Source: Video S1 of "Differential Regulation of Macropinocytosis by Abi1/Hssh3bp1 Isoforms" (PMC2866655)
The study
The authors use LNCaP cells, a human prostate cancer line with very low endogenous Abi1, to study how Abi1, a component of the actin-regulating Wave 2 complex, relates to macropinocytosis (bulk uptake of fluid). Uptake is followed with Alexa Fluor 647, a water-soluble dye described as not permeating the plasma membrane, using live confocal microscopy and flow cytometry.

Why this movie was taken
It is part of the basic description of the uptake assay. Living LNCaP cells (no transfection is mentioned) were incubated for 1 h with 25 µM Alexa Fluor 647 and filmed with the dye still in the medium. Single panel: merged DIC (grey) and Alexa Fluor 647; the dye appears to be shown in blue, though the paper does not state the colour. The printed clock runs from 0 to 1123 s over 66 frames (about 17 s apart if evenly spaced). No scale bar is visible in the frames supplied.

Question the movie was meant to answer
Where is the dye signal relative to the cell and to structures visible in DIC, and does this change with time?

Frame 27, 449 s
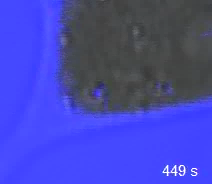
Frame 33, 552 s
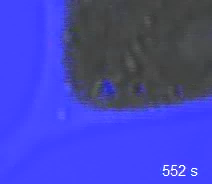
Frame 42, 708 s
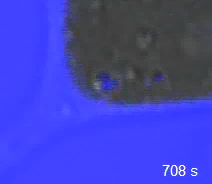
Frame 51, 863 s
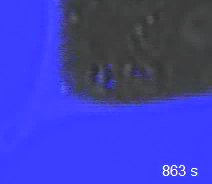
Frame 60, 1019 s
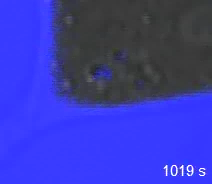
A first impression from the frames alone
A bright body appears to travel out into the thin corner extension and return to the cell body. A compact bright spot sits at the corner dye border at 415–535 s. At 552–638 s a similar spot lies clearly beyond the border, inside the DIC-visible extension, and moves outward. It then drifts back (673–794 s), and a spot is again at the border from 828 s. The notes follow only bodies inside the dark area. If this is one organelle, the apparently dye-filled zone contains cytoplasm wide enough for organelle traffic, and the visible vesicle population is only part of the total. Identity across sampled frames is inferred. Whether the spot carries its own dye cannot be told, because it is overlaid by medium signal.

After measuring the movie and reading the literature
A granule wanders in the cell's thin margin
In one living prostate cancer cell, a bright granule wandered for about four minutes in the thin cell margin, which looks flooded with dye probably because surrounding medium is recorded over it, but whether this same granule came from and returned to the thick cell body could not be proved.

The question is whether an organelle leaves the thick cell body, enters a corner that looks flooded with dye, and comes back. Two tests come first because they fail to support the full story. A depth or membrane test cannot be run: no z-stack, label or washout exists for this cell. And the identity test at the two ends of the trip came out weak. Entry needs a 22 px jump; it is the shortest pairing, but the body resembles its supposed later self (0.66) less than it resembles the body that stayed behind (0.89). At the exit, two candidates fit about equally (0.84 and 0.81). Between 415 and 535 s there are two or three bright bodies near the corner, not one.

What is seen is the middle part. In the DIC-only companion, the same recording (66 of 66 frames match), one bright body is present in the thin margin in 15 of 15 frames from 552 to 794 s. It lies on the dye side of the blue border in 15 of 15 at three thresholds, and inside the DIC cell edge by at least 16 px in 15 of 15. A detector that finds 144 of 150 copies pasted into medium finds none naturally in the control medium in 66 frames. The body moves 11 px outwards, 12 px after shift correction. It returns 29 px, but only 18 px after correction, so movement of the cell or stage accounts for part of the return. It stays in the broad base of the extension.

Its own dye cannot be read there because blue is clipped. In the dye-free zone of this cell, DIC-dark bodies carry more local blue than DIC-bright ones in 64 of 66 frames, though 10% of bright detections are also blue. So the traveller is probably not a fluid-filled macropinosome; lipid droplet or lysosome is conjecture. The bright body therefore says little about hidden uptake vesicles.

The blue border is probably where the cell becomes thick enough to exclude medium from the optical section (inference). The authors state that background prevented analysis of extensions and that vesicles are enriched there, shown in Fig. 2A, S1 and Video S3. Fig. 2B shows bright bodies in the blue zone of this corner. Fig. 7 adds nothing on organelles.

The nearest paper opened tracks lysosomes in living LNCaP. Movement of organelles in peripheral cytoplasm is established knowledge. What remains is one unlabelled body in one cell: real in its middle part, ordinary, with a useful warning that the blue border is not the cell edge.

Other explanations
1) Debris floating in medium: 0 such peaks in medium areas over 66 frames with a detector that finds 144 of 150 pasted copies; body inside outline 15 of 15. 3%.
2) Particle on the outer surface: cannot be excluded without z; resemblance to internal bodies argues against. 5%.
3) Body swap: at entry 40% (likeness 0.66 against 0.89), at exit 50%, within 33-47 about 10% (consecutive likeness 0.62-0.90). The 415-535 s part certainly has more than one body.
4) Drift or cell movement: explains part of the return (29 px becomes 18 px after correction) but not the outing (11 px becomes 12 px). Not the main cause.
5) Cytoplasm of the extension filled with dye: the paper reports no apparent diffusion across the membrane and washed cells show vesicular dye. The clipped blue cannot itself settle it. 3%.

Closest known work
Nearest opened: PMC11473802 (passages), live tracking of LAMP1-labelled lysosomes in LNCaP and other prostate lines, with machinery for outward and inward traffic. Same: motile organelles in living LNCaP. Differs: labelled, no DIC-bright bodies, no dye-covered margin. What is left as new: only this one unlabelled body in one cell, nothing of principle.
PMC2866655 (source, opened in passages): same cell; vesicles in extensions and background problem stated; motion of the bright body not found.
Titles and openings only, not opened: PMC9452499 (most organelles move both ways on microtubules), PMC9527339 (motor-driven lipid droplets; a candidate identity), PMC8825987 (lysosome motion in PC12 neurites).

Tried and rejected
Backward tracking from frame 33 with a 9 px gate found nothing; a 14 px gate tracked to 47-48, then took a wrong peak at 49 and was lost at 50. Patch likeness did not prove either link: it disfavoured entry and tied at exit. Direct dye reading in the body: impossible, blue clipped. First dye comparison with loose peaks was weak (dark 15%, bright 6% above 40); stricter peaks with a local annulus gave 47% and 10%, and by frame 64 of 66. A DIC-dark body at the foot of the extension in about frames 40-54 was suspected by eye but detected in 1 of 12 sampled frames, so not claimed. Directed motor runs not claimed: MSD rises from 37 to 259 px2 between lags 1 and 8, roughly linearly, and 17 s sampling is slow. Scale by matching Fig. 2B is rough (about 0.09 um/px), so results are in pixels.

